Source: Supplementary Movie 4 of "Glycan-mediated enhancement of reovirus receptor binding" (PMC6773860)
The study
The authors use atomic force microscopy, biolayer interferometry and single-particle tracking to examine how reovirus binds two cell-surface receptors, α-linked sialic acid and the protein JAM-A.

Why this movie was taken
It is one of four tracking movies (virus strain T3SA+ or T3SA−, without or with free Neu5Ac, a soluble sialic acid). Here it is T3SA−, a strain with a point mutation (P204L) in the σ1 attachment protein so that it does not engage sialic acid, with Neu5Ac present (1 mM). Two JAM-A-expressing hamster cell lines are co-cultured: Lec2-JAM-A (deficient in sialic acid; mCherry, red) and CHO-JAM-A (unlabelled, grey). Virus particles carry Alexa Fluor 488 (green). The grey background is the transmitted-light (PMT) signal. Lines added by the authors are particle tracks: white on Lec2-JAM-A, black on CHO-JAM-A. Single-panel confocal movie, focused on the upper cell surface, at room temperature after 30 min on ice; one frame every 13.32 s for about 30 min, starting right after virus addition. No scale bar or clock is visible in the sample frames.

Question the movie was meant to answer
How do individual particles of this strain move on the two cell types when free Neu5Ac is present?

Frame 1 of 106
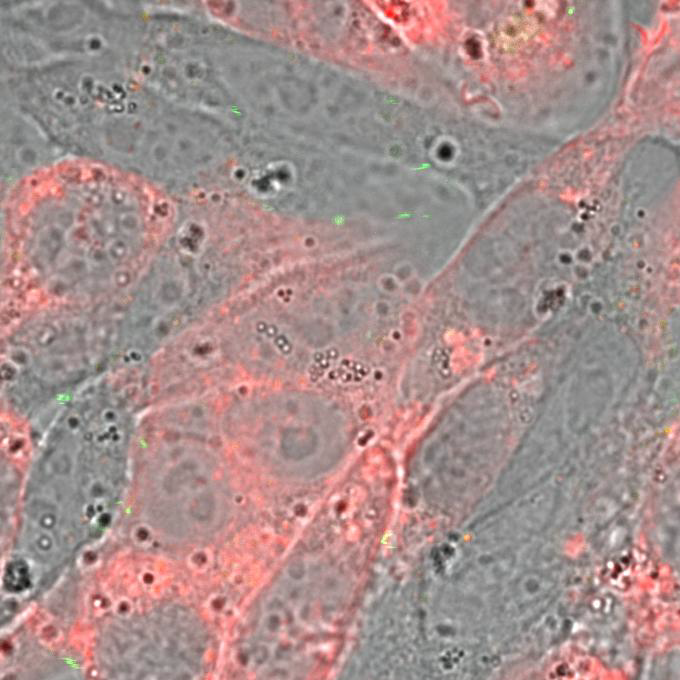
Reovirus is beginning to meet its host cells here, and the question is which receptor holds it. The virion is a non-enveloped particle about 85 nm across that attaches through σ1, a trimeric fibre. In type 3 strains the shaft of σ1 binds sialic acid with low affinity, which helps the virus adhere and also raises its avidity for JAM-A (PMC8041799), the junctional adhesion protein bound more tightly by the σ1 head. Integrin-assisted endocytosis normally follows. P204L weakens glycan binding (PMC3150272), so T3SA− should depend mainly on JAM-A, which both cell types express. Sialylated CHO cells and sialic-acid-deficient Lec2 cells should therefore hold it similarly, and free Neu5Ac should neither compete with it nor boost its JAM-A binding, making this essentially a control.

The cells form a crowded, spread layer, with mCherry-positive Lec2 cells interlocked with unlabelled CHO cells; mCherry is largely excluded from the Lec2 nuclei. Only a few Alexa 488 virions have reached the surface, over both cell types and some near cell borders. Several appear as broken streaks rather than round spots, probably because they moved while being scanned, so they may be loosely tethered or still diffusing just above the membrane. No tracks are drawn yet, so one frame cannot separate binding from passing contact.

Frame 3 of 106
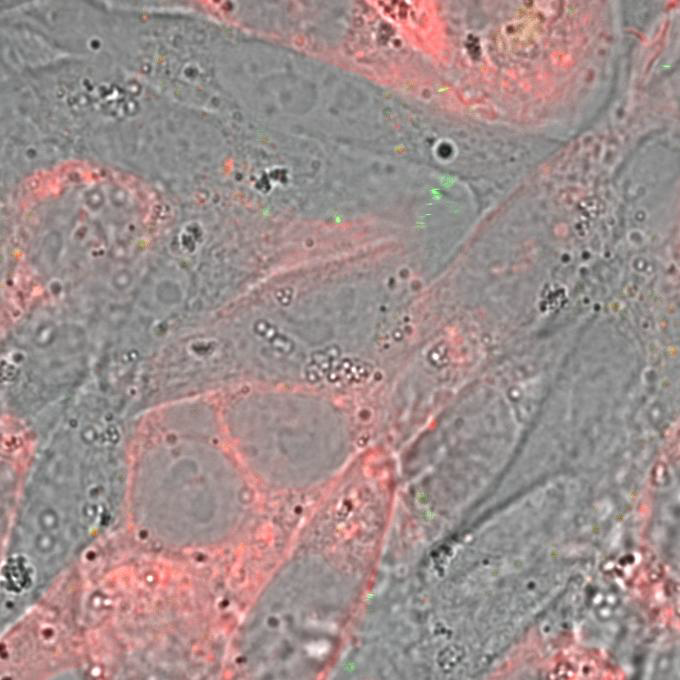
Virions are sorting into a held minority and a mobile majority, as expected when capture depends on a σ1 head meeting JAM-A. One particle, beside the border between a Lec2 and a CHO cell, keeps its place through about 27 s and stays compact. A free virion this size should diffuse roughly 15 µm between frames, so this one is probably tethered, most likely by JAM-A, though the images do not show the receptor. A fainter neighbour also stays nearly in place.

Most other early particles are gone from their first positions. Over the CHO surface near a rounded cell margin, signal recurs in shifting places and is now a scatter of broken streaks, probably a few virions moving during the scan, either weakly attached or just above the membrane. The focal plane has also shifted, changing the mCherry pattern, so some losses may not be detachment. With so few particles, neither cell type yet shows an advantage.

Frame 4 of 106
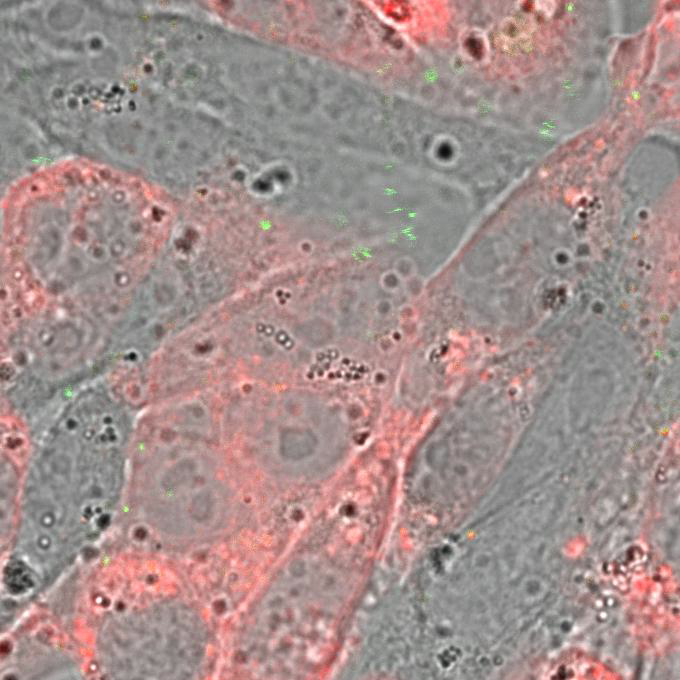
More virions are now reaching the layer, as expected while the inoculum is still mixing and settling: Alexa 488 signals appear over both cell types, including several compact spots along and over Lec2 cells that showed none before. The cells' optical section has shifted again, and mCherry-filled cytoplasm now spreads across Lec2 nuclei that were clear of it 13 s ago, so some of these virions may have come into focus rather than just arrived.

Virions still differ in mobility. Compact ones stayed put while the scan crossed them, which fits σ1–JAM-A tethering but could also be brief pauses. Others break into stacked streaks, including the group over the CHO surface, which has spread toward the Lec2 border; these are probably moving in the fluid or barely attached.

The particle I called probably tethered is now a faint, wider patch centred on its old site, as a virion still held but out of focus would look. Its neighbour has brightened and shifted by about 1 µm (by nuclear size). Tethering of the first remains likely, though release and replacement are not excluded. Neither cell type shows a clear advantage.

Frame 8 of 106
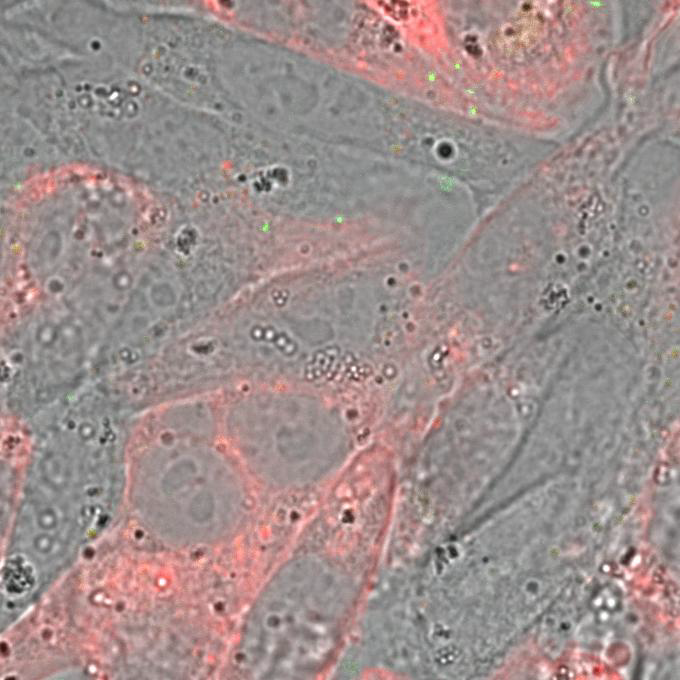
Several virions are now held at the cell surface for close to a minute or longer, which is stronger evidence for real attachment than the short pauses seen earlier. The first particle at the Lec2–CHO border, blurred since the last focal shift, is compact again on its original site, so it was defocused rather than released and has probably been held since the start, about 90 s. Its neighbour on the same thin Lec2 margin keeps its place through about 53 s, and so does another virion over a neighbouring Lec2 cell. A further one, at a CHO–Lec2 border, stays put but fades. Lec2 cells lack sialic acid and Neu5Ac is present, so JAM-A is the likeliest anchor. Up to 12 σ1 trimers per virion could engage several JAM-A molecules, and scaffold links to actin probably limit drift, though neither is visible here.

The virions over the Lec2 nucleus are clearest when focus is high and missing now that the nuclei are sharp. They were probably on the apical membrane and are simply out of focus, so their loss does not show release or uptake. Streaked virions over CHO cells disappear, return and disappear again, consistent with passing, unbound particles. Neither cell type shows a clear advantage yet.

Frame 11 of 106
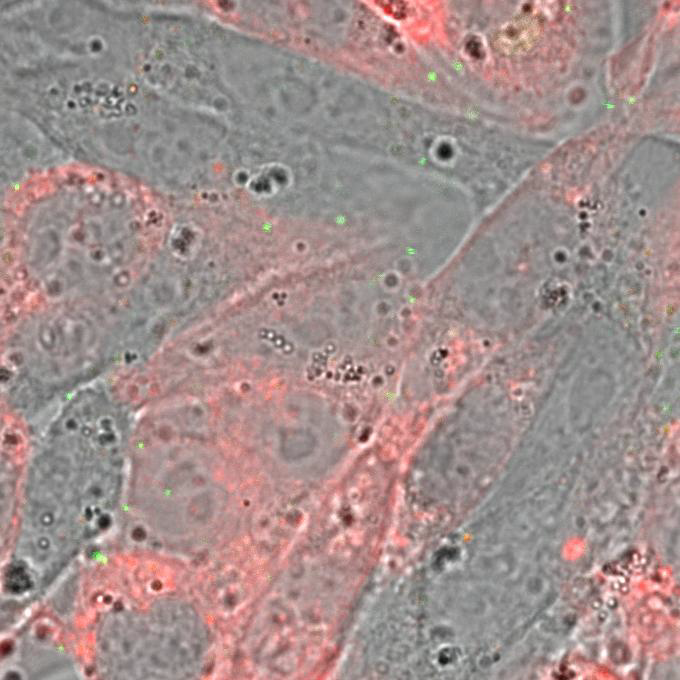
The virions already held on Lec2 cells are still held, so their attachment has outlasted another 40 s. The pair on the thin Lec2 margin and another pair over a neighbouring Lec2 cell barely shift. Confinement without sialic acid continues to favour JAM-A, probably through several σ1 heads per virion. Between the margin pair, another particle appears in one frame and is gone in the next, which could be a brief unsuccessful contact.

More compact virions become visible on the large Lec2 cell as focus climbs and mCherry-filled cytoplasm spreads across its nuclei. Two near its edge were already faint 13 s earlier and brightened in place; a third appears over the nucleus. They probably sit on the apical membrane, supporting the defocus explanation, although fresh arrival is possible for the third.

Over CHO cells, a diffuse signal disappears and separate streaks appear, still consistent with mobile virions. More long-lived spots lie over Lec2, but the sample is small and focus is uneven, so this is not yet a preference.

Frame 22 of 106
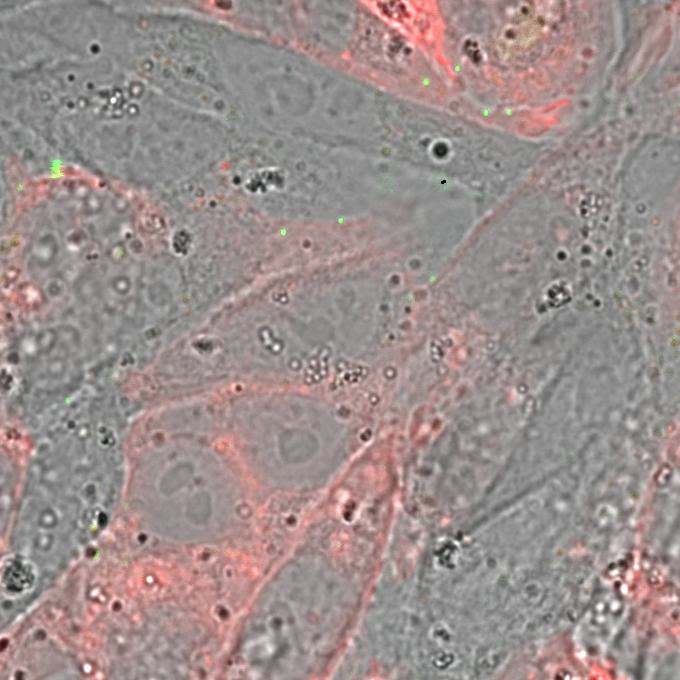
Attached virions are proving to be long-lived but not fixed. On the thin Lec2 margin, one of the pair keeps its place for the full 2.5 min, while the other holds for about 90 s and then creeps some 2 µm (judged from nuclear size). Nearby granules move much less, so the virion has probably slid with mobile JAM-A or swapped one receptor for another; replacement by a new virion is possible.

Capture also continues. The two virions on the upper Lec2 cell remain near their earlier places and others join them near its edge, at least one held for close to a minute. Another settles at the Lec2–CHO border.

Spots over the large Lec2 cell fade as its nuclei sharpen, which fits defocus rather than uptake. A bright streaked signal at another Lec2–CHO border, seen only now, may be a moving clump. The authors' first visible track, a black mark over CHO, is too short to reveal mobility or a cell-type difference.

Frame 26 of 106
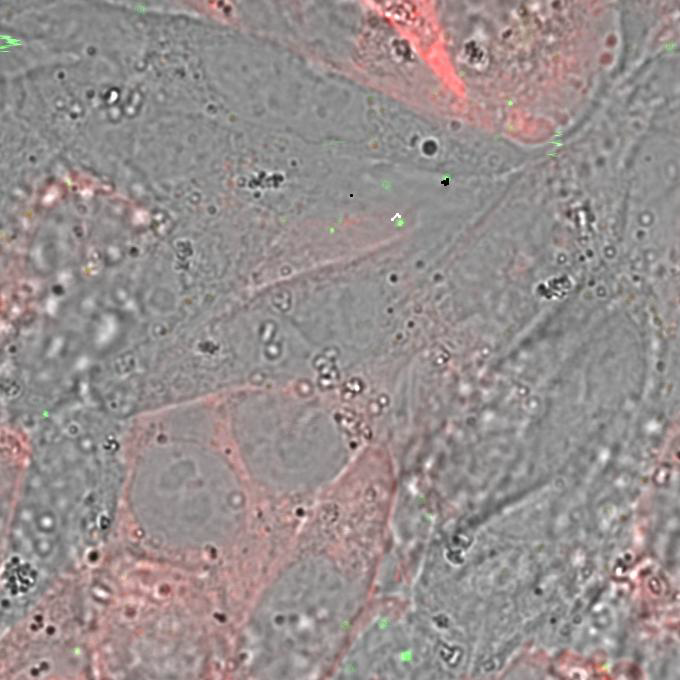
A virion on a CHO cell now gives the first usable tracking evidence, and it is confined. Over about 53 s its black track has only thickened into a compact knot, roughly 1 µm across by nuclear size, with faint virus signal still beside it. Sialic acid is available on this cell, but P204L should prevent its use, so JAM-A probably holds this virion too. A brighter virion or clump over a thin part of a CHO cell near a Lec2 border has kept its place for about 27 s; it came into view with a change of focal plane, so it may have been there before.

At the tip of the thin Lec2 margin, a virion appears amid streaked, probably unbound particles and stays after they go, consistent with capture from the fluid. Its white track zigzags over only 1–2 µm, suggesting local wandering of the virion on its receptor.

The older margin pair and most spots on the upper Lec2 cell are gone, but their loss accompanies the same focal shift, so release or uptake cannot be inferred. A third virion between the pair's former sites stays sharp and barely moves for about 27 s. Confined virions now occur on both cell types.

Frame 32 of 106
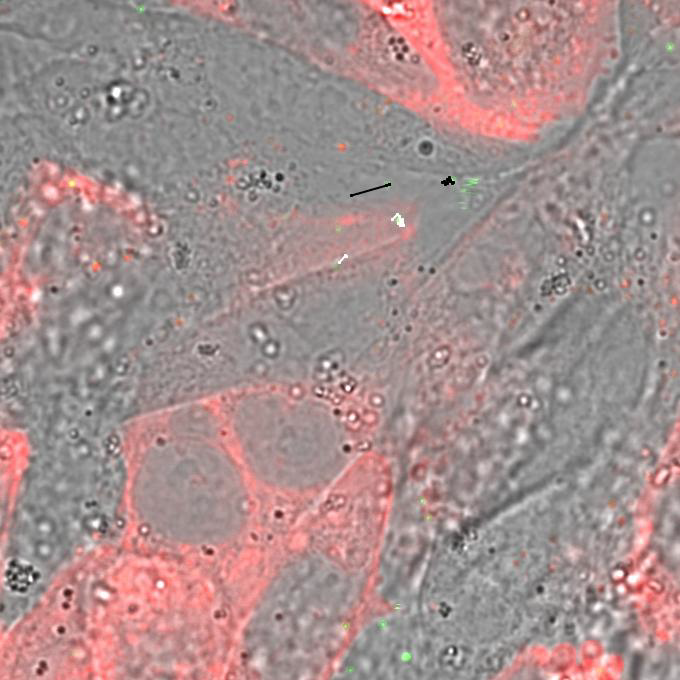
Virions on CHO cells now show what looks like capture: a mobile particle stops and is held. A second black track records one straight step of about 4 µm by nuclear size, then gains no length for more than a minute, with faint virus signal at its end. The step starts where a streaked, probably unbound particle lay and ends, one frame later, where a blurred but rounder spot appeared, so it probably records a virion moving through the fluid until a σ1 head engaged JAM-A; gliding along the membrane, or linking of two different virions, is also possible. The older CHO knot has barely widened, and the bright clump and its neighbour near the Lec2 border stay put throughout, about 80 s.

On the left, another CHO-associated virion holds for two frames, breaks into streaks, then vanishes. Streaking before loss favours detachment over defocus alone.

On the thin Lec2 cell, the tip virion's white track thickens but stays confined, and a new track begins on the margin with a step of about 1 µm. The virion between them keeps its place. mCherry rises in all Lec2 cells at once, too quickly for new expression, so optical or detector changes are likelier. A CHO–Lec2 difference in mobility is still not established.

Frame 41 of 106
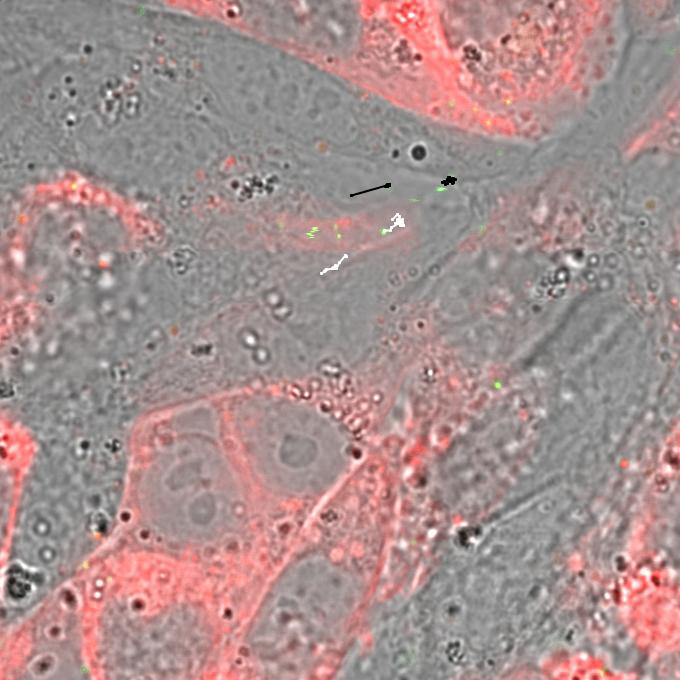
A wandering virion now probably goes from exploring to holding on. Over a weakly mCherry-positive Lec2 cell, a streaked particle shifts for over a minute, then a bright, compact one appears near the upper edge of that cell's nucleus and barely moves for about 27 s. Such a stop fits a σ1 head finding JAM-A, although a second virion could have landed there.

Bound virions on the thin Lec2 cell keep drifting. The margin track reaches about 3 µm, mostly running along the margin away from the tip, and the tip virion leaves its cluster by 1–2 µm. JAM-A sliding in the membrane or stepwise exchange of σ1 contacts could do this without sialic acid. The virion between them, in contrast, still wanders within only about 1 µm.

On CHO, the straight track gains only a small terminal knob, and weak virus signal still shows at its end in most frames, which fits arrest. The bright clump near the Lec2 border holds for another 90 s or so, then dims to a faint halo on the same site as focus shifts and Lec2 nucleoli sharpen, so it is defocused rather than released or taken up.

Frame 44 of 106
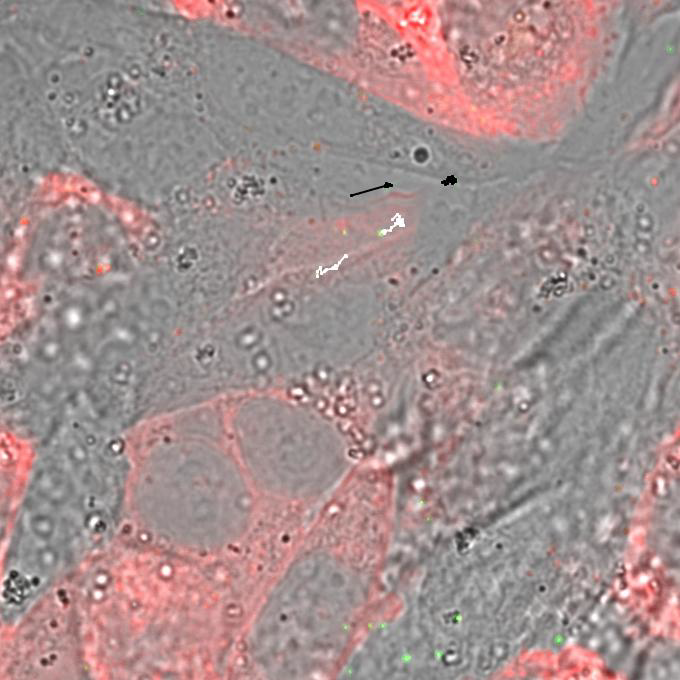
The virions on the CHO surface beside the large Lec2 cells are back in view, showing that they had never left. As focus returns to its earlier plane and Lec2 nucleoli fade, the bright clump and its fainter neighbour reappear on the sites they held before, so both have now been in place for roughly four minutes. Two more spots beside CHO granules stay put for about 13 s and may have been captured meanwhile or only now come into focus. JAM-A could hold them, with P204L preventing use of CHO sialic acid, but such complete stillness would also fit virions stuck to the substrate beside or under this thin part of the cell. By contrast, a streaked signal over another CHO cell lasts one frame, consistent with an unbound particle passing by.

On the thin Lec2 cell, the tip virion stays near its displaced position, while the margin track gains less than 1 µm: slow, local drift rather than free diffusion. The virion that seemed to settle above a Lec2 nucleus holds for another 27 s, then dims in place, which favours defocus over departure. The black tracks barely change, and neither cell type yet shows a mobility advantage.

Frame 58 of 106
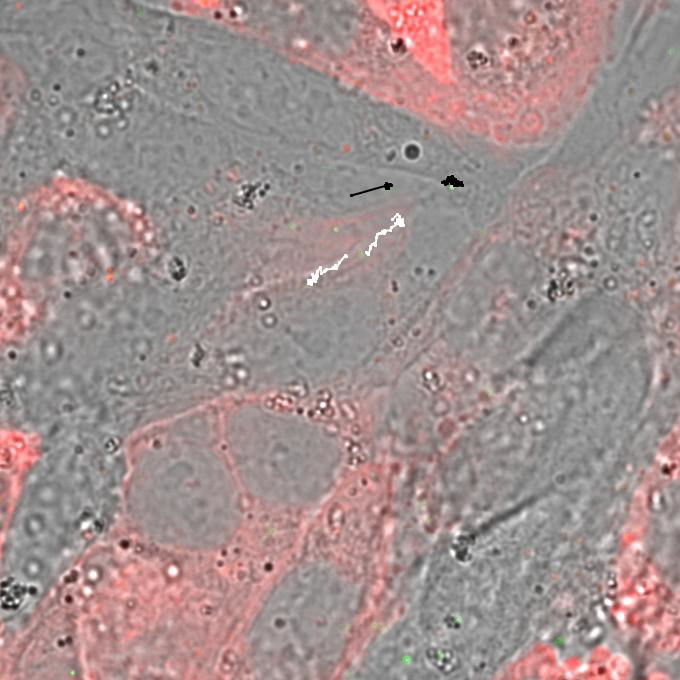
Virions on the thin Lec2 cell are now travelling slowly in the same general direction. The tip virion's track grows by about 2–3 µm (by nuclear size) toward the cell body, mostly in the first two minutes, while the margin track advances only about 1 µm over three minutes. Their paths roughly follow the cell's long axis, so rearward flow of membrane or cortical actin carrying JAM-A could contribute to their drift. Yet the virion near them on the same cell has stayed within about 1 µm for over seven minutes, so any flow does not carry every virion; receptor diffusion or slight cell retraction could also explain the drift.

CHO-associated virions wander more locally. The older knot broadens modestly, with faint virus beside it, and the straight track's terminal knob thickens. Near the large Lec2 cells, the CHO-associated clump has now held its site for about 7.5 minutes and its neighbours for three or more, although granules jostle beside them, so they may be fixed to something more rigid than mobile JAM-A. Over another CHO cell, a streaked signal shifts within a small area for over a minute, then disappears, as a loosely tethered clump or passing particles might. Greater travel on Lec2 is suggestive, but four tracks cannot establish a cell-type difference.

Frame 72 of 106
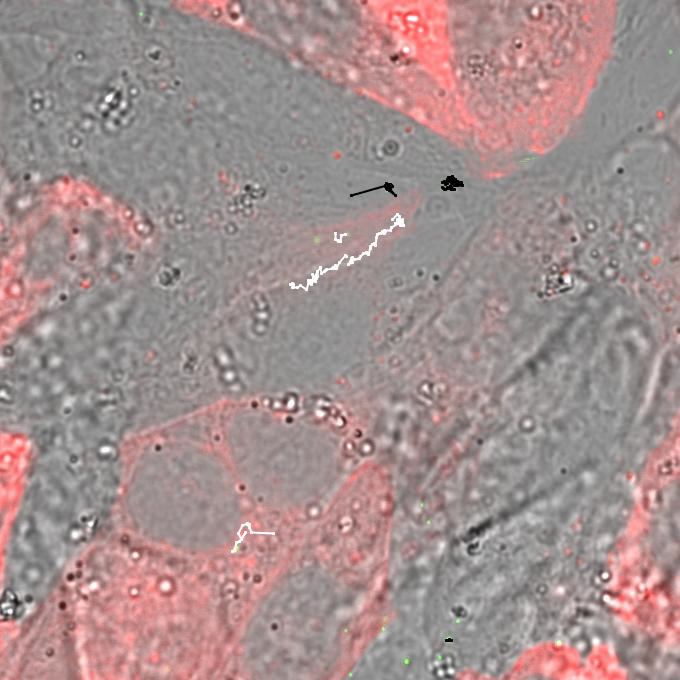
Virions on Lec2 cells keep travelling, and no longer on the thin cell alone. Over the large Lec2 cell, a virion shifts about 2.5 µm (by nuclear size) in its first 27 s or so, then creeps about 4 µm more over nearly three minutes, curving along the nuclear edge. The slowdown would fit a loosely held virion gaining JAM-A contacts and then drifting with them. Because the nucleus is sharply focused, though, the virion could instead have been internalised and be moving through perinuclear cytoplasm; no uptake step is visible.

On the thin Lec2 cell, both older virions advance about 2 µm farther from the tip, and the tip track reaches the start of the margin track; both tracks then stop as an abrupt focal shift takes their virus signal away, so tracking has probably ended. Beside the virion confined there for about nine minutes, a bright new one appears. Afterwards one of the two makes a short, crooked track and the other roams over 2–3 µm, so held and mobile states coexist on one cell.

On CHO, the knot stays confined, but the arrested virion adds about 1 µm, so its hold is not permanent. Another virion appears and begins a compact track, and the untracked ones nearby keep their sites. Displacement looks greater on Lec2, but with few tracks.

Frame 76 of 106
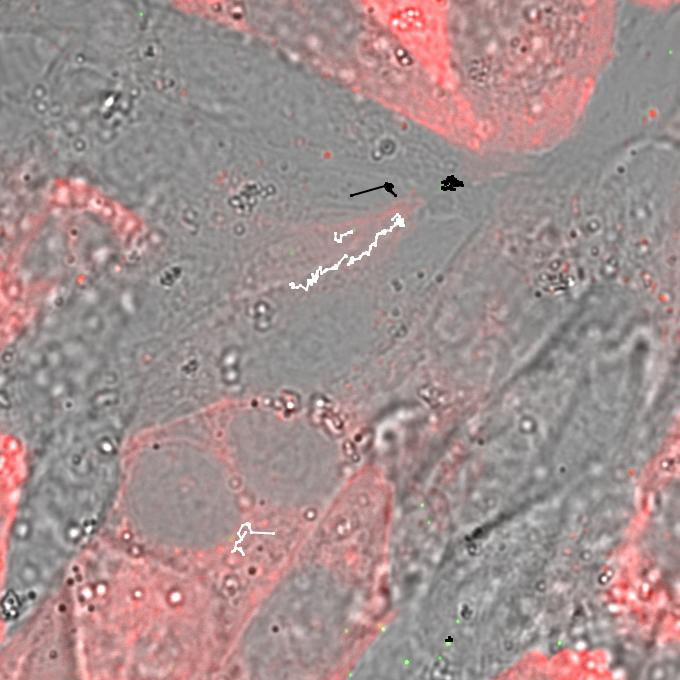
Virions on the Lec2 cells are now wandering locally rather than travelling. Beside the nucleus of the large Lec2 cell, the tracked virion turns back and jogs over about 1 µm (by nuclear size), with its signal still visible. That fits random motion within a small zone better than sustained transport along microtubules, though it does not settle whether the virion is on the membrane or inside.

On the thin Lec2 cell, the newer track grows by roughly 1 µm toward the tip, opposite to its two older neighbours, while the untracked virion beside it shifts 2–3 µm the other way, so uniform rearward flow now looks less likely; JAM-A diffusion could explain such scattered motion. Both older tracks still gain nothing and carry no virus signal at their ends, as they have since the last focal shift, so this is lost tracking rather than evidence of a pause.

CHO-associated virions remain tightly held, with the newest track gaining only a tiny nub. A rounded, refractile bulge rises at a Lec2–CHO border within about 27 s, probably a membrane ruffle or bleb, with no visible link to virus.

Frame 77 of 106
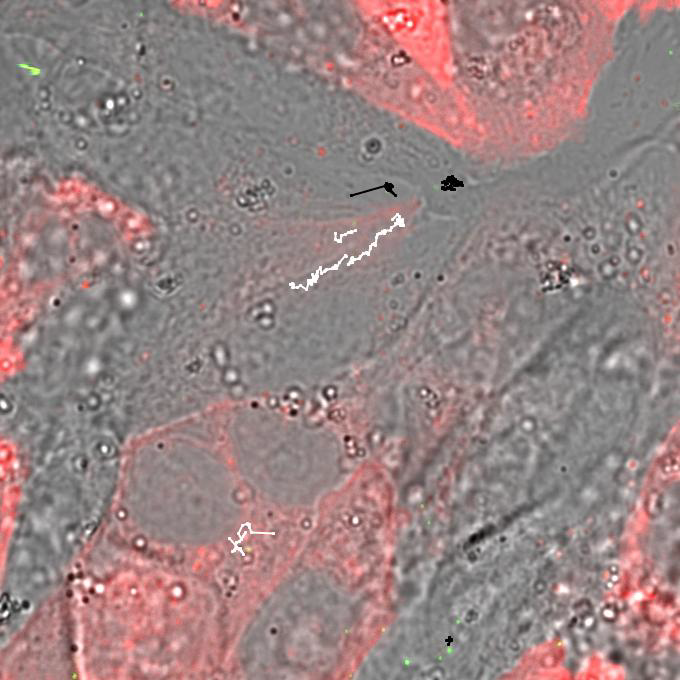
The virion beside the large Lec2 nucleus is still wandering back and forth. Its signal was at the nuclear edge 13 s ago and now lies about 2 µm (by nuclear size) away, on the opposite side of its recent path. The drawn track has just reached the earlier site, so it seems to lag the virion by about one frame. If this is the same particle, the reversal again argues against steady directed transport. It fits a virion diffusing with JAM-A or exchanging σ1 contacts, though an internalised virion jostling in a vesicle remains possible.

Several CHO-associated virions near the large Lec2 cells keep their places, and the nearby black track gains only a small nub, so their hold persists. Over a distant CHO cell, a bright streaked signal appears where none was seen 13 s before, probably a virion or clump passing in the fluid. On the thin Lec2 cell, tracks barely change.

The border bulge is no longer visible as focus shifts, so calling it a bleb or ruffle is now less secure.

